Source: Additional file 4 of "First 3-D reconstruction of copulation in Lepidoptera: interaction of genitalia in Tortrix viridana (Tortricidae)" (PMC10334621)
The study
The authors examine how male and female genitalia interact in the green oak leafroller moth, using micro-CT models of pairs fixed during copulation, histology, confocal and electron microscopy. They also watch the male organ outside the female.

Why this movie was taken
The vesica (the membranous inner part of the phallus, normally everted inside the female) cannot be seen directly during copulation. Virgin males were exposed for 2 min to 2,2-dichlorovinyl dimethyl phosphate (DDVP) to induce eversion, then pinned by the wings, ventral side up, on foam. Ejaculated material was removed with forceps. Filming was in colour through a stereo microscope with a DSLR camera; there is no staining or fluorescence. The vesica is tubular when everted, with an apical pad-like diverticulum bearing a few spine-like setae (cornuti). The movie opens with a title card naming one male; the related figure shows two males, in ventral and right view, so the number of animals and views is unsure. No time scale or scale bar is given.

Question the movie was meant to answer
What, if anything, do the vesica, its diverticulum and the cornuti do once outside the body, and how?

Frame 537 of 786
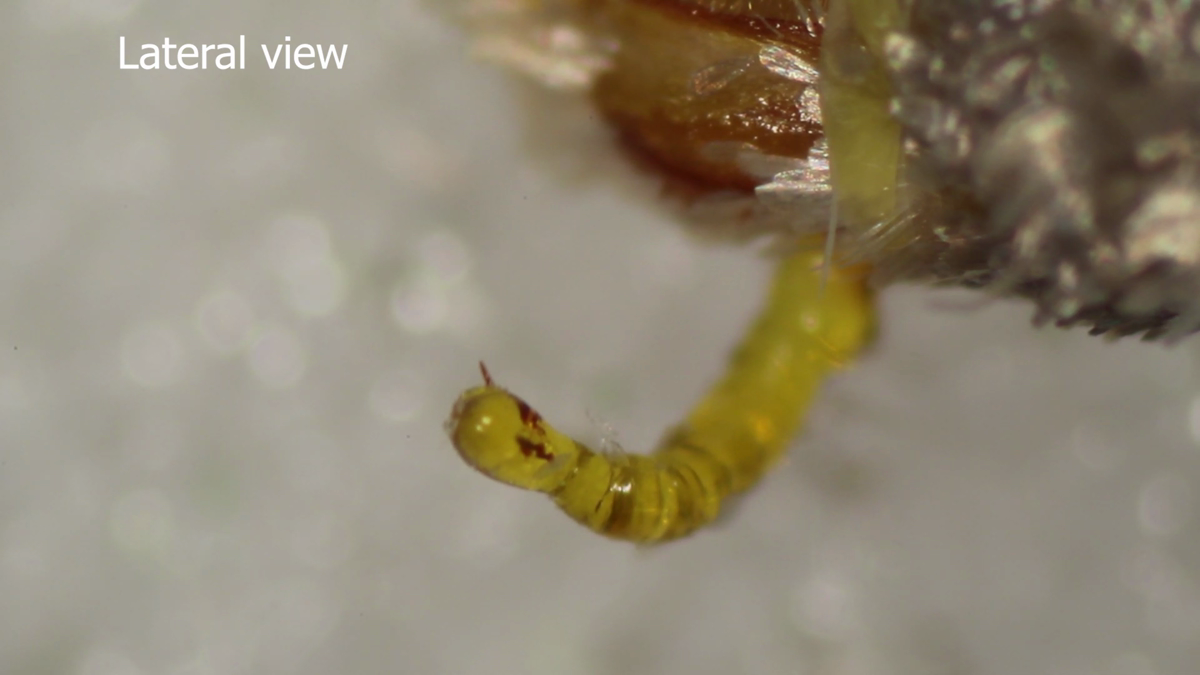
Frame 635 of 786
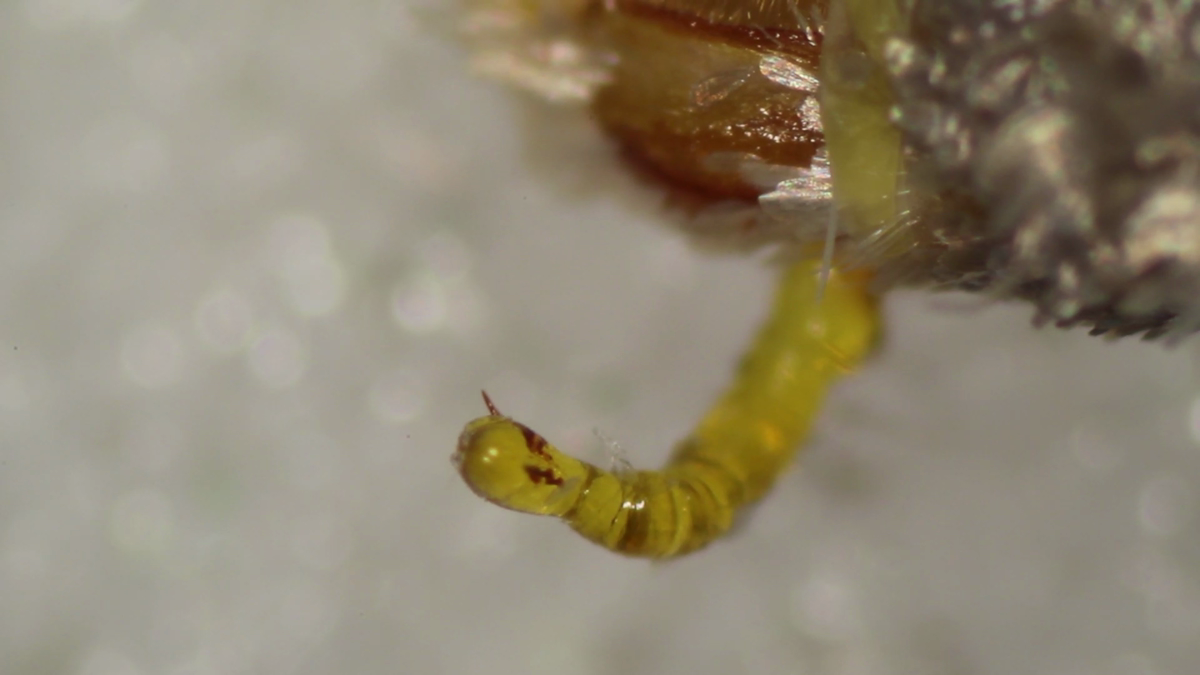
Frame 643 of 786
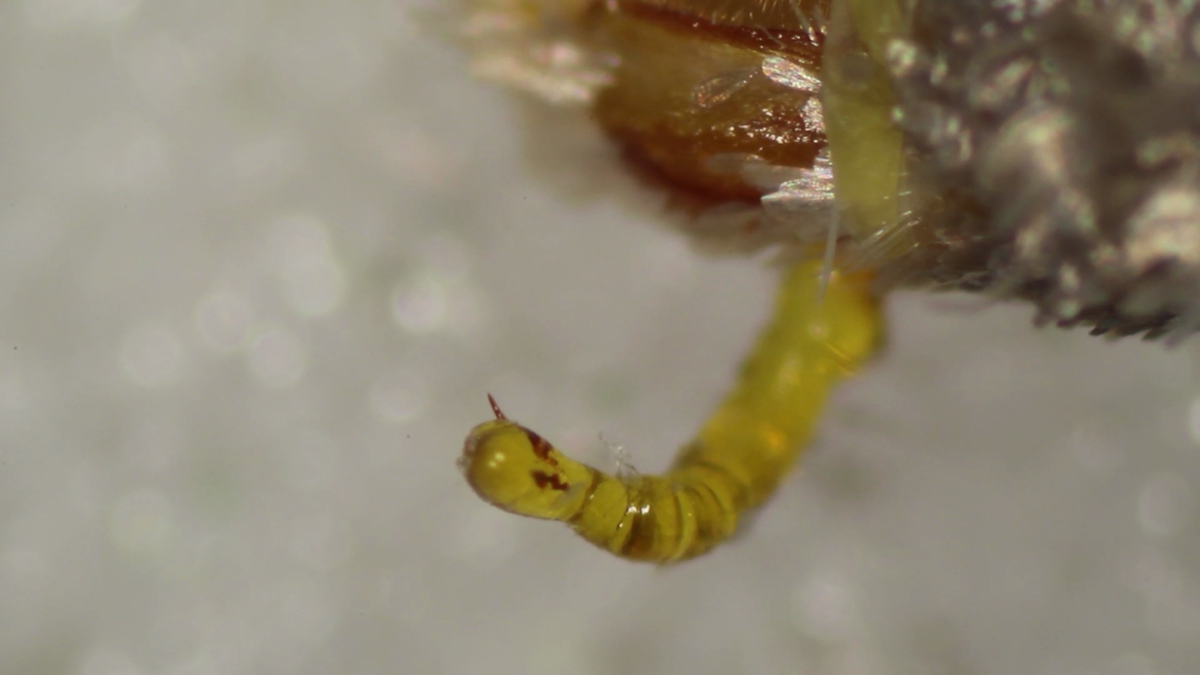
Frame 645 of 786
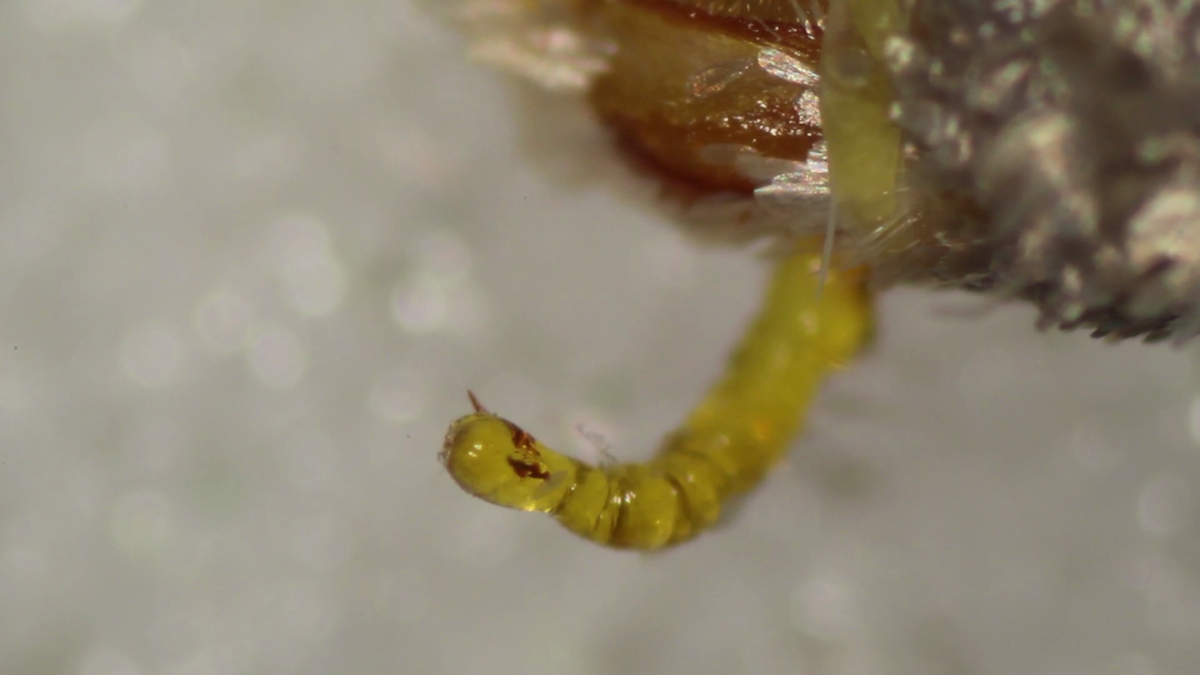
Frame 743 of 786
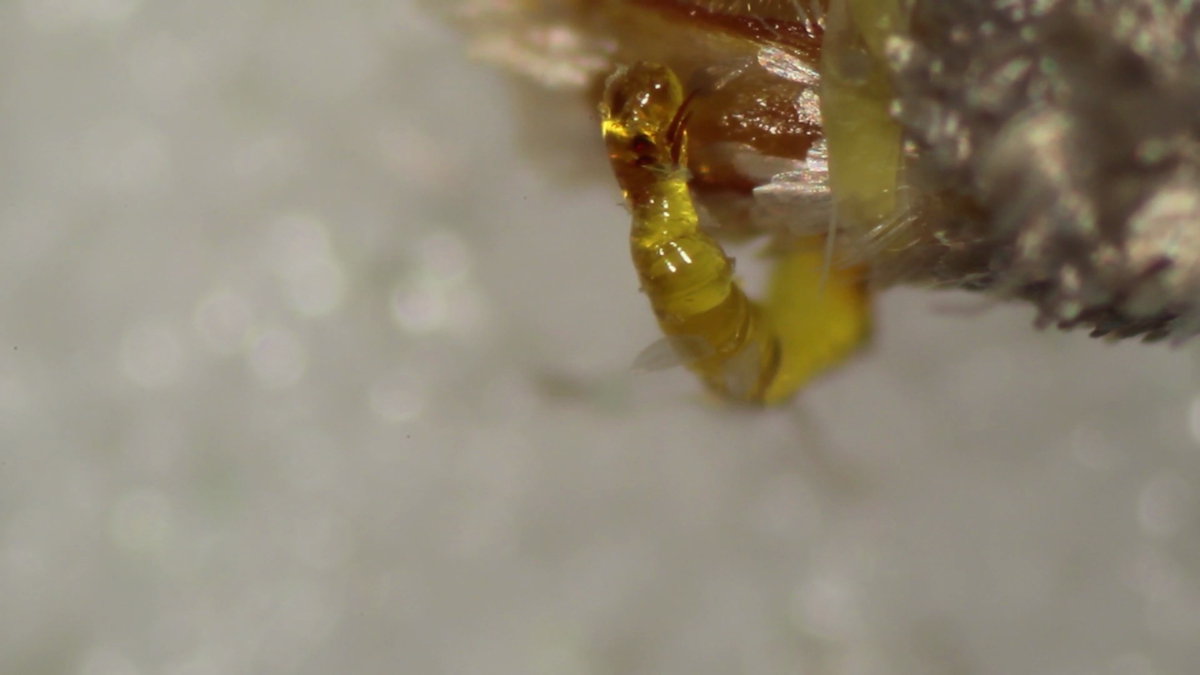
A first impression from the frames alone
Probable cornuti stand off the diverticulum in the deepest curls, while the resting spine view is lost partway. Seen: one spine projects from the tip at rest (449, 471, 561, 717). It is reduced to a small apical point at half curl (493). In the deepest curls (673, 740, 743) two slender spines stand off the root-facing side. They are less distinct in the shallower full curls (516, 583) and lie closer to the pad at partial curl (762, 785). Inference: bending could tension the membrane at the spine sockets and tip them outward, linking spine exposure to curl depth without any spine muscle. Roll of the tip, focus and the changing background could give the same sequence, so this is unproven. It bears directly on what the cornuti do.

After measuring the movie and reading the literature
Moth penis spines show more in deeper curls
When the everted inner penis of one green oak moth curls tightly, two of its spines stand clear of the soft tip, but their angle to the tip looks unchanged from the single camera view, and the authors already report that the spines spread with each pulse.

The test that would settle the cause, the three-dimensional angle between spine and pad, cannot be run on a single-camera clip. What follows separates what is seen from what is inferred, in one male.

The vesica carries two short combs of spines, the cornuti, beside a soft terminal pad. The description holds. A spine that projects at rest shrinks and is lost from profile in 4 of 4 rises and returns in 3 of 3 completed falls. At the root-facing edge a long spine and a shorter one clear the pad in both full curls and the one partial re-curl after an edit at 643/645. Before the edit they do not clear it in the first curl and barely do in the second. Mean overhang is 0, 2, 13 and 13 px in successive full curls and 11 px in the partial one. These are by-eye landmarks, corrected once; an automatic tracer failed in several frames and did not support the length trend.

The proposed cause was that bending stretches the sockets and tips spines outward. Against it, the spine's in-plane angle to the local pad axis stays 33-46 degrees with no trend (n 14, rho 0.18), while its visible length grows from about 33 to 54 px. Comb patches seen apart at rest merge and re-form in a new arrangement, as a turning tip would give, and the authors call the bend dorso-lateral. At equal curl height, overhang is 2 px before the edit and 11 px in the partial re-curl, so depth alone does not set exposure.

Some results do not favour the turning-view reading. The gap between the edge spine's base and the inner patch widens from about 21 to 26 px with depth, as real comb spreading predicts, although pad width is flat. The partial re-curl exposes the spines with this gap back at 22 px. A tilt along the line of sight would be invisible. Sharpness also rises with depth.

Anatomy limits the idea further: each row is fused by thick cuticle, yet some muscle fibres do reach the proximal cornuti, so 'without any spine muscle' is too strong.

The main event is already published. The source paper says the cornuti spread out at the moment of pulsation and attributes this to hydrostatic pressure; Fig. 10 shows only a shallower curl. What remains new is a small descriptive detail. Searches of open titles and abstracts found no paper measuring cornutus angle during flexion.

Commitment: mostly a turning view (0.55), probably with pressure-driven spreading added; bending as a separate driver about 0.08.

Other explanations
1. Pressure-driven spreading of the combs (the authors' account). For: they report cornuti spreading at the moment of pulsation; no muscle in the median diverticulum; patch spacing rises from 21 to 26 px. Against: pad width does not rise (72-79 px, rho -0.05), though a pad swelling along the line of sight would be missed. Main cause 0.27; contributing about 0.6.
2. Bend-driven tension at the sockets (first reader). For: exposure tracks curl height. Against: no in-plane change of spine angle to the pad axis (rho 0.18, n 14); exposure differs at equal height (11 against 2 px); spine bases in each row are fused by thick exocuticle. 0.08.
3. Muscle pull. Fibres do reach the proximal cornuti, so 'without any spine muscle' is too strong, but the authors assign them to retraction. 0.03.
4. Focus and background. Sharpness tracks depth, and in shallow curls the spine lies near the dark valva. Against: at 519 and 521 the backdrop is pale and no long spine is seen. Main cause 0.07; it probably exaggerates the trend.

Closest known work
Nearest: PMC10334621 (opened), the source paper: same movie, same spreading cornuti, attributed to hydrostatic pulsation. Left over: only a graded exposure in one male and the unchanged in-plane angle, both descriptive.
PMC12407467, Peridea anceps (opened, passages): dichlorvos-treated males whose deciduous cornuti are dragged off by ejaculate; no bending effect described there.
PMC12022670, Moechotypa diphysis beetle (opened, passages): repeated endophallus expansions and a spine map; no spine-angle data in the passages read.
PMC6848236, PMC13091580 and PMC4714340 were seen only as search results.

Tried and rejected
Automatic tip and width segmentation ran out of memory. Background subtraction broke against the valva in deep curls, so pad top was read by hand. Ridge tracing failed or overran in several frames and did not support the length trend. First landmarks at 681, 731 and 571 were misread; corrected in a check. Comb identity was ambiguous near 523-527 and 585-589 because of blur. The ventral-view male was not measured: debris sticks to the spines and focus is lost around 287-301.

